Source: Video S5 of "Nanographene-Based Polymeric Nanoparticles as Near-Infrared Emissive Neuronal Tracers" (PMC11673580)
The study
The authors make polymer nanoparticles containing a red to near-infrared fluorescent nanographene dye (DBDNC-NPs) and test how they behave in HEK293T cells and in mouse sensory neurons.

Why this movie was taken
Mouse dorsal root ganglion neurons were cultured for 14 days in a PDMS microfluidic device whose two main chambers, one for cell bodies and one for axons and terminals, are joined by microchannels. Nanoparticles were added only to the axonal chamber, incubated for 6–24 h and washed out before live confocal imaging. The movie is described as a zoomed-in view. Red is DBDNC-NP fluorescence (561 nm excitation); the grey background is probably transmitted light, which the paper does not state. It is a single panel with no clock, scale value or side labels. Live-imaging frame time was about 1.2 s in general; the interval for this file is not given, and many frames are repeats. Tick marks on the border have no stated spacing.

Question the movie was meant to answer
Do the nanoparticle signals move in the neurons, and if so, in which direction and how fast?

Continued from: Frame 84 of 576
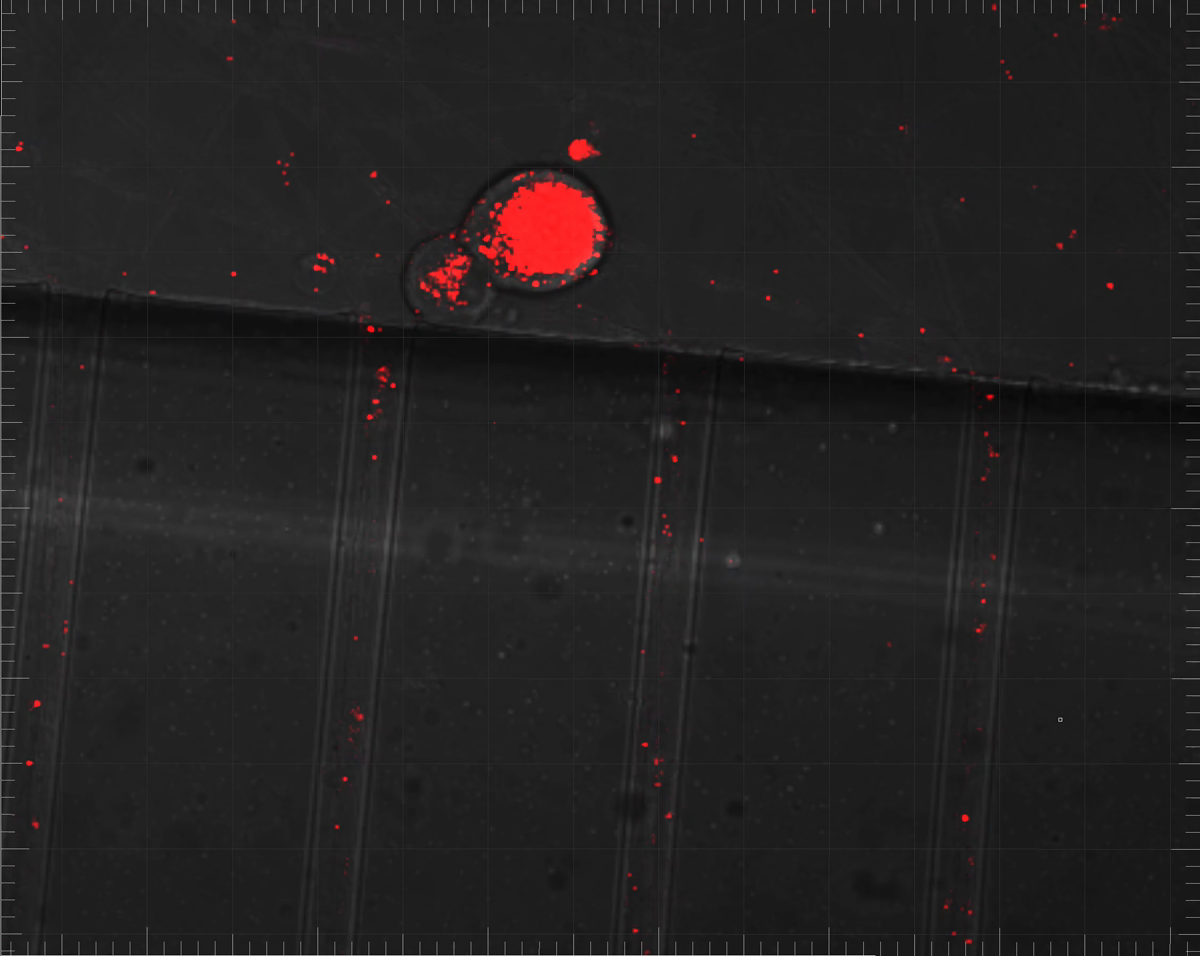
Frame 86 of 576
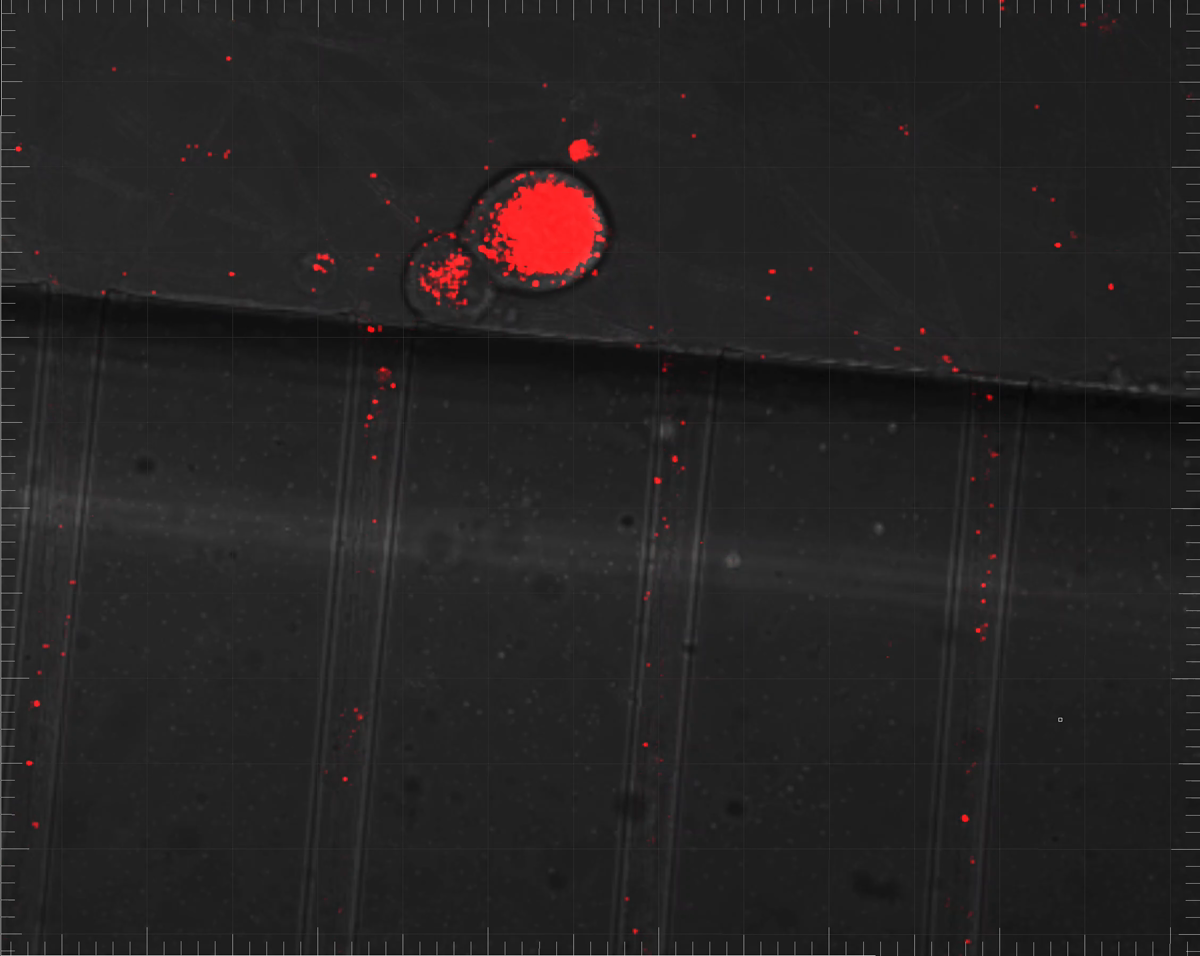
The neurites still carry cargo past parked compartments. Beyond the farthest channel's mouth, the running punctum has almost stopped, and a second now appears on the same line behind it, by about a third of a soma width. This is the order seen around frame 14, so it may be a repeated recording instead of a second pair of organelles.

In the smaller cell's neurite, two anchored puncta stay put and a third appears between them and the cell, as happened before. This fits endosomes pausing at a recurring site, but the arrival itself is not seen, so they could equally be leaving.

In the channel nearest the somata, the cluster at the mouth holds, whereas one deeper punctum disappears and another appears closer to the mouth. If these were one organelle, dynein would be carrying it toward the soma, but two different organelles would look the same. The tight trio in the next channel has loosened, so part of it was only pausing.

Out in the chamber, the upright cluster is gone and a similar-sized row lies about half a soma's width away. If it is the same group, whole-group displacement and turning favour loose drifting material over transport. The large soma's store is unchanged.

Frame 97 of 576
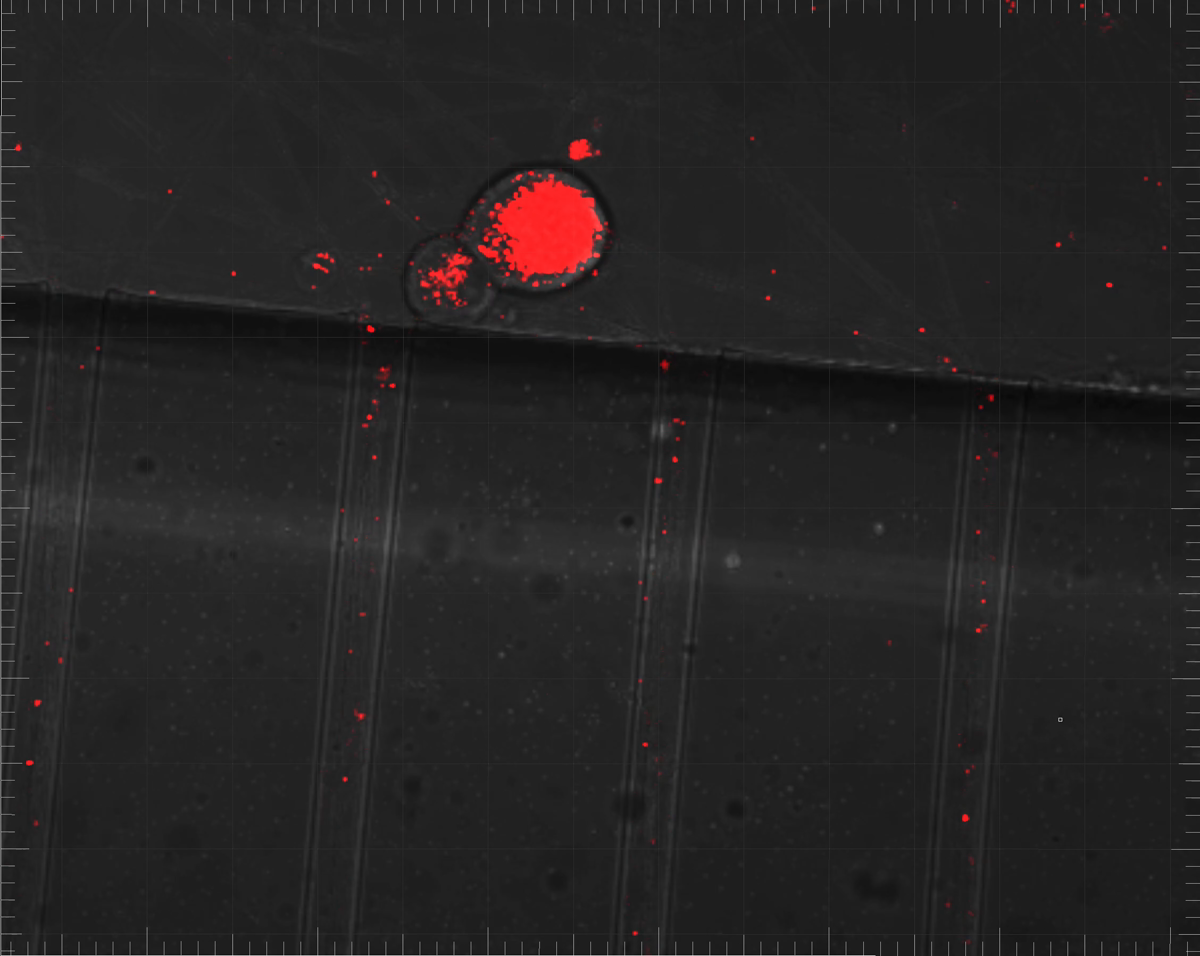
The axons hold most of their visible cargo in place, with movement in a minority of compartments. Beyond the farthest channel's mouth, the second punctum follows the first along a faint thin process, closing from about a third of a soma width to less than a tenth, then stops beside it. Both came from the direction of the mouth, so this is probably retrograde cargo halting at one site, although the soma it was bound for is not identified.

The cluster inside the channel nearest the somata keeps its arrangement, as do the bright pair in the next channel and the brightest deep punctum in the channel farthest along the wall. The third punctum in the smaller cell's neurite also stays, so that site looks like a place where organelles halt for long periods rather than a brief stop.

At the next channel's mouth a punctum brightens and a small pair appears deeper beside the parked cargo, with no approach visible. Isolated puncta come and go along the wall between the large soma and that mouth.

The loose row in the chamber disappears early, consistent with material drifting out of focus. The large soma's store draws back slightly on the side away from the smaller cell, more likely gradual bleaching than export. Speed remains unresolved without the exposure interval.

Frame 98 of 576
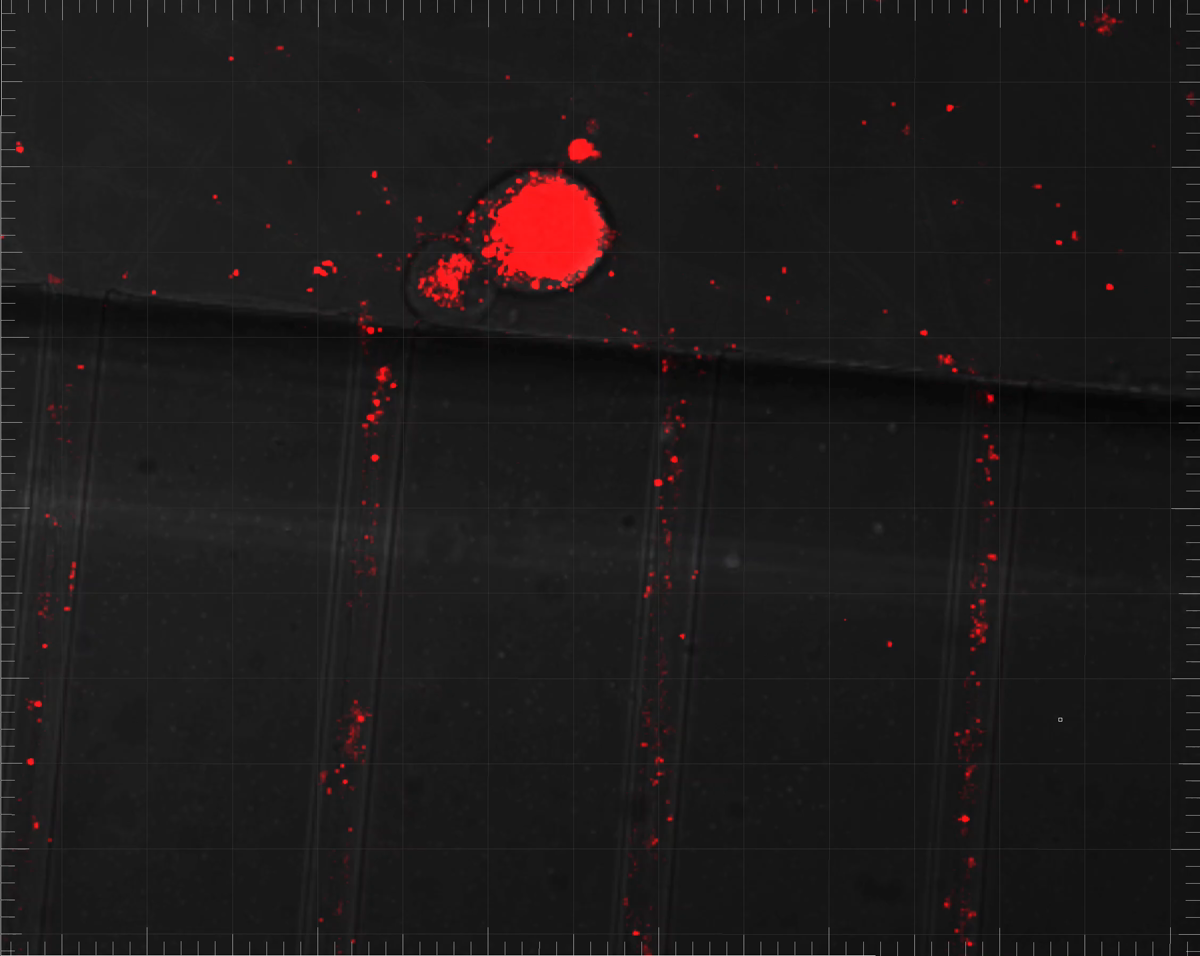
The neurons have almost certainly not received a burst of cargo. Faint compartments return at once in all four channels, both cells and the cell-body chamber, while transmitted-light detail dims in the same step, as in the earlier jump. Dynein-driven delivery would build up along the axons instead.

The two jumps are 72 frames apart, one eighth of the file, so the movie may be replaying one recording; a reset of focus or detection is the alternative. My earlier preference for bleaching needs a condition: the fade can be irreversible bleaching only if this is a replay, since bleached dye would not recover together everywhere.

The cluster inside the mouth nearest the somata, the bright pair in the next channel and the deep bright punctum in the farthest channel span the step in place, as do three puncta along the smaller cell's neurite. If it is a replay, these compartments occupied the same sites at the recording's beginning and end, supporting prolonged parking. The soma's fuller store is not evidence of retrograde arrival.

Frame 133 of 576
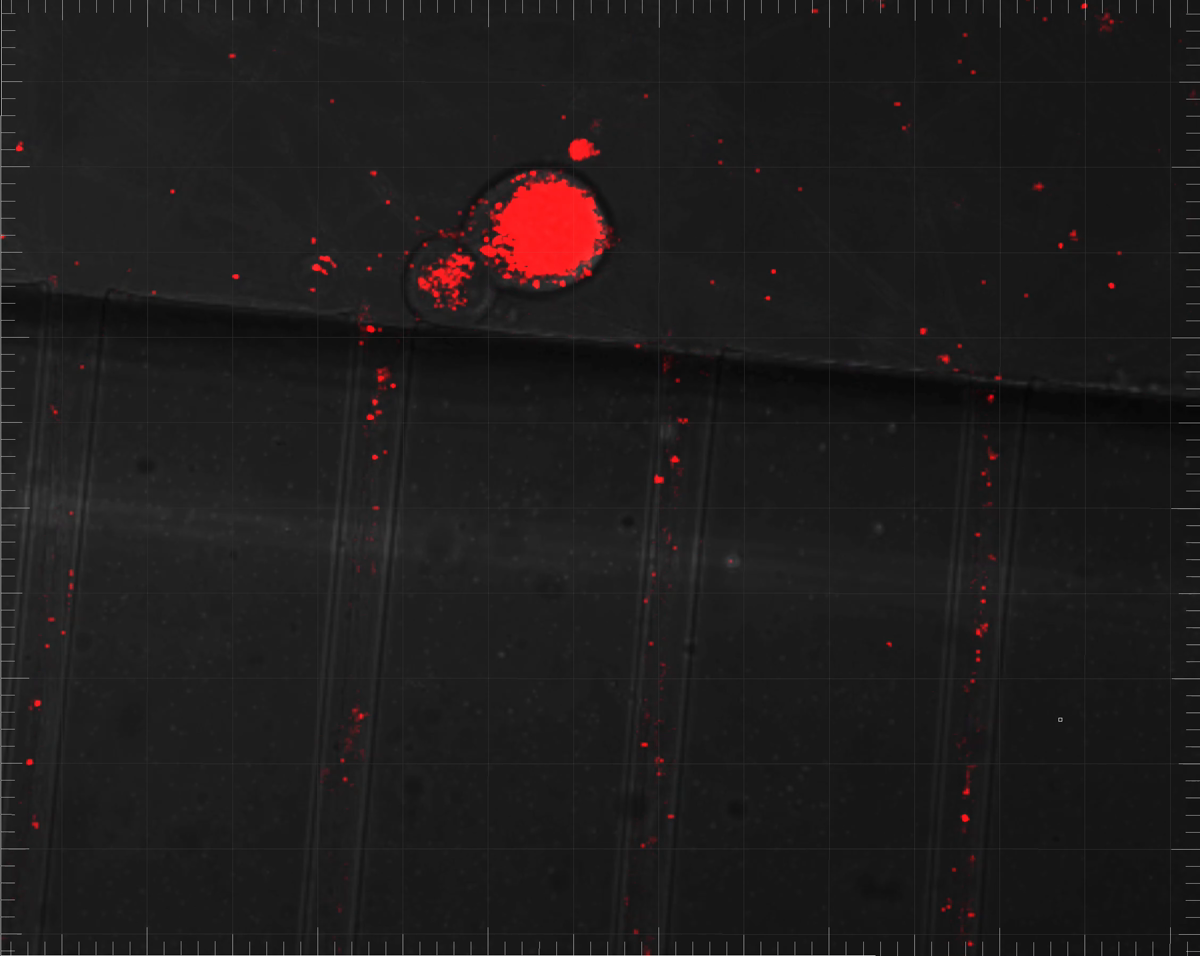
The axons and both cells again lose faint nanoparticle signal gradually while bright compartments stay parked, the same course seen after the previous jump. The movers repeat too. The bright compartment in the chamber again runs and reverses along its straight process, a punctum along one wall of the next channel again steps toward the mouth, and the string in the opposite outermost channel again turns axonward, all at the earlier positions. This makes replay the strong reading, with bleaching the likely cause of the fade.

The deep group in the channel nearest the somata dims largely in place instead of shifting toward the mouth, so dynein-driven clearance cannot readily explain its loss. The large soma's store retreats at its rim and the bright body beside it shrinks slightly too, so the axons are not visibly feeding either one.

The cluster inside the mouth, the bright pair in the next channel and three puncta along the smaller cell's neurite hold throughout, consistent with tethered lysosomes. The smaller cell's puncta separate and shift locally.

If this is a replay, the "recurring" pause site I described in that neurite was probably one event seen twice, not independent evidence. The same runs in both directions are seen again, still without a speed.

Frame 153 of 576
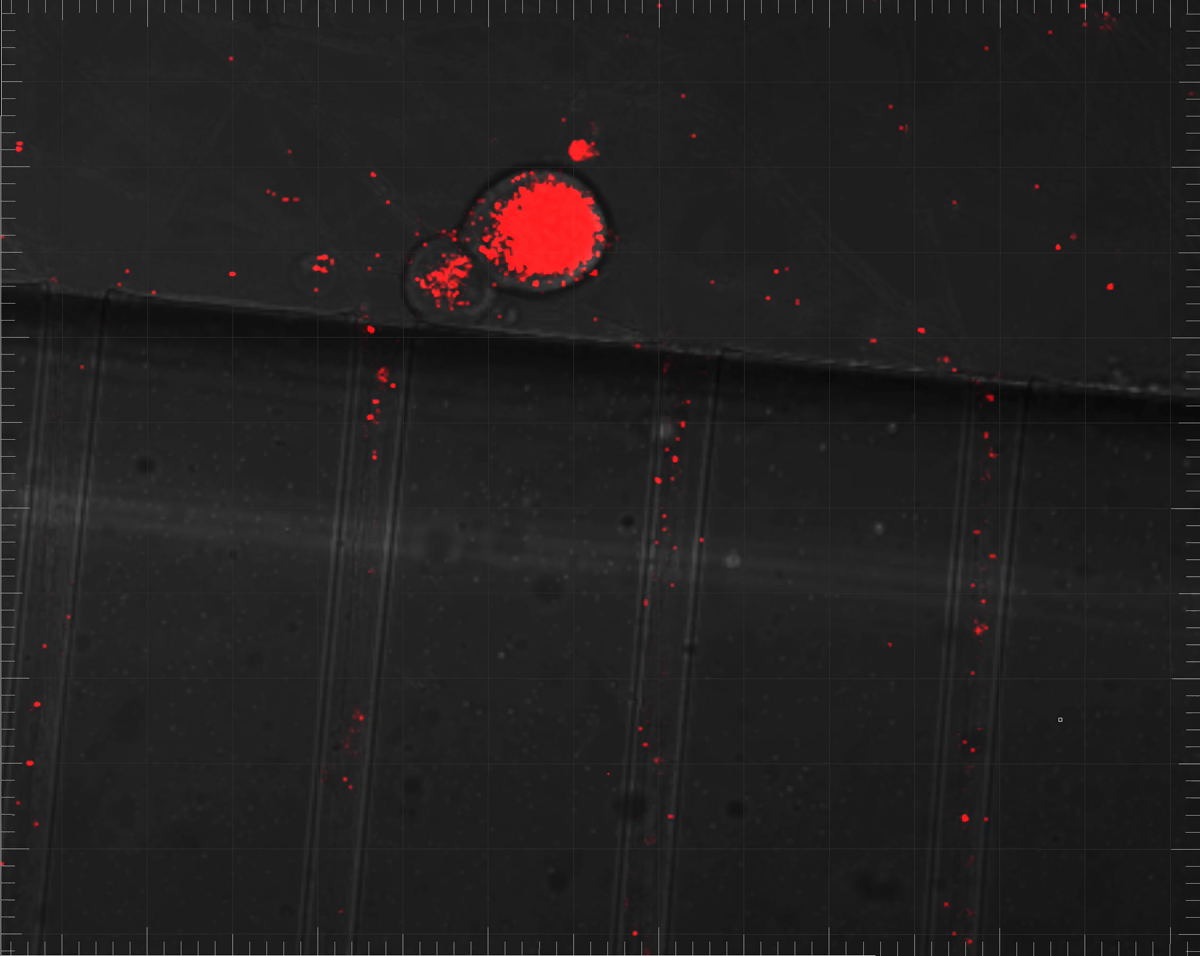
The axons keep their brightest nanoparticle compartments parked while faint signal fades and only a minority of cargo changes place. The cluster inside the channel mouth nearest the somata, the bright pair in the next channel and the deep punctum in the farthest channel all hold, as expected for tethered lysosomes.

Around them, a few puncta join the lower end of the first cluster and soon disappear. In the next channel, the steady punctum near the mouth stays, and a separate one appears on its mouthward side at the end, either an endosome stopping there or one rising into focus.

True displacement shows elsewhere. In the opposite outermost channel, the string of puncta moves axonward, its deep end by about a sixth of a soma width. Beyond the farthest channel, a punctum leaves the row at the mouth and runs out into the chamber, probably retrograde.

The smaller cell's puncta shift locally. A thin process now shows in line with its parked puncta, strengthening the case for a neurite. The large soma's store keeps thinning at its rim, probably by bleaching. A short row appears in the chamber about when replay would predict, so this interval is probably not independent evidence.

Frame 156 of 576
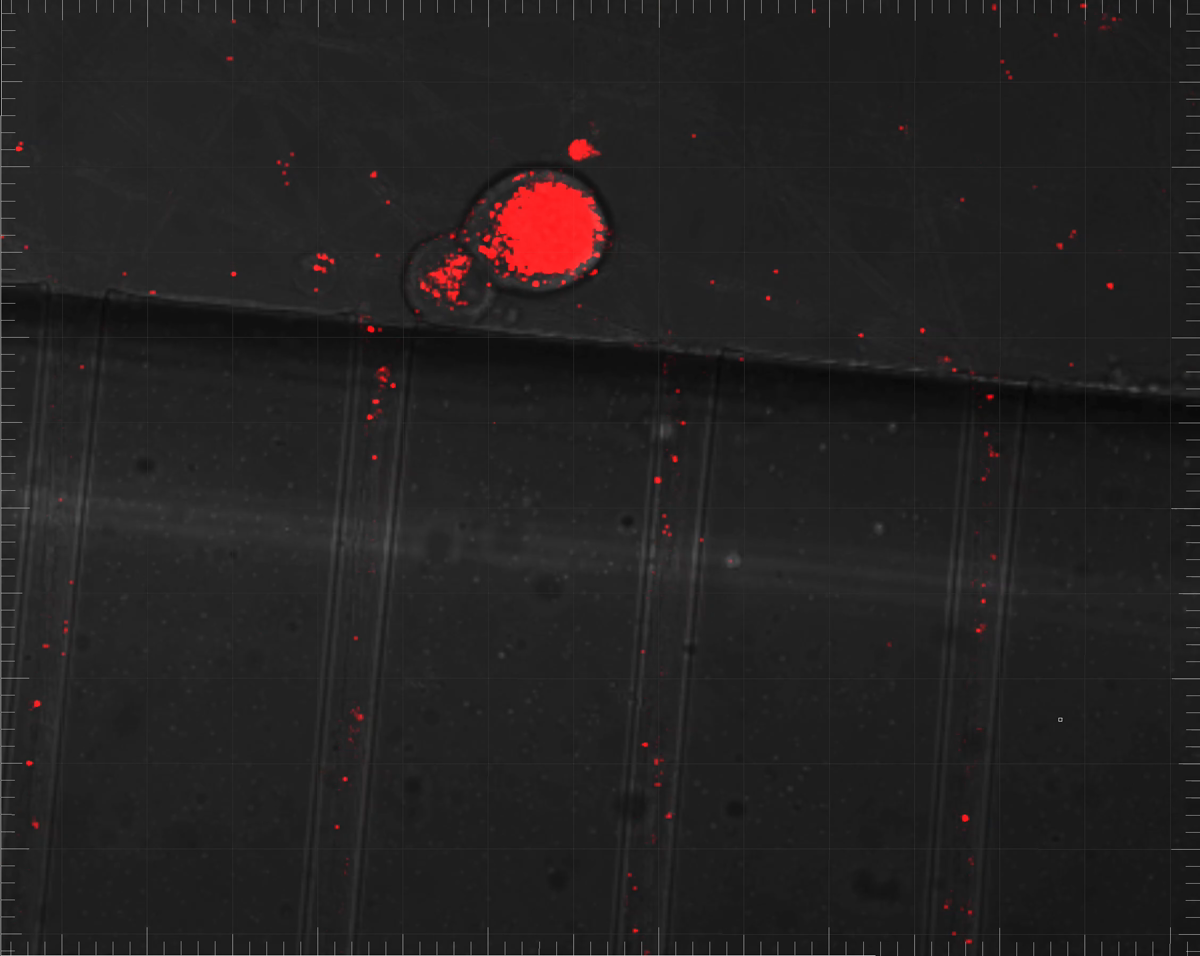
The axons swap out much of their faint cargo in a single step while holding the brightest compartments. In the channel next to the somata's own, scattered puncta give way to a tight trio beyond the parked bright pair, and the cluster inside the mouth nearest the somata loses only one of its lowest puncta. The deep bright punctum in the farthest channel also holds.

The chamber's short row becomes an upright cluster in the same step. Both changes were seen 72 frames ago, at frame 84, so the replay reading is now strong: the trio is probably the same pause seen twice, not evidence that the site repeatedly halts endosomes.

In the channels the step is abrupt, with no intermediate positions, so motor-driven organelles could have moved between exposures, or dim ones dropped below detection. One compartment is clearer. Beyond the farthest channel's mouth, the running punctum advances again in the same direction, by only a tenth of a soma width, as if its motors were disengaging. The smaller cell's puncta shift locally and the large soma's store is essentially unchanged, giving no sign of measurable delivery.

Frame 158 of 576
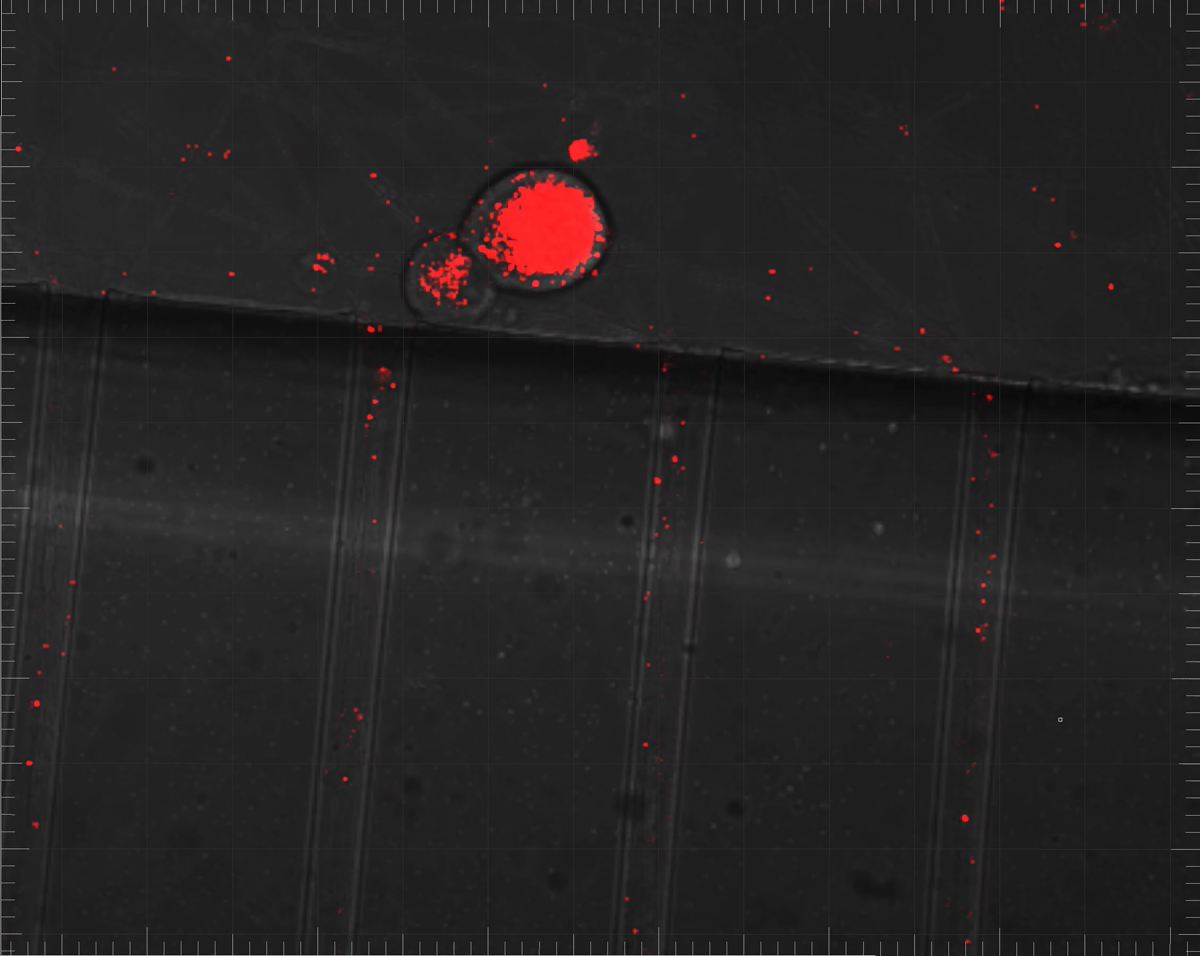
The axons replace some faint cargo while the parked compartments stay fixed. This step repeats the one at frame 86, 72 frames ago. The same third punctum joins the pair in the smaller cell's neurite, the trio in the next channel loosens, and the upright cluster in the chamber gives way to a row farther from the soma. Beyond the farthest channel's mouth, a second punctum again appears behind the one that has nearly stopped. This supports replay, so the arrivals are not independent evidence of transport.

In the channel nearest the somata, one deep punctum disappears and another appears closer to the mouth, nearly nine-tenths of a soma diameter away. If the soma is 20–40 µm wide, as is common for these neurons, a single organelle would have covered roughly 17–35 µm. Dynein cargo at 1–2 µm per second would need about 9–35 seconds. At an exposure interval near 1.2 s, two different organelles are likelier; a longer interval would leave a retrograde run possible. This pair of puncta therefore settles neither direction nor speed, and the large soma's store is unchanged.

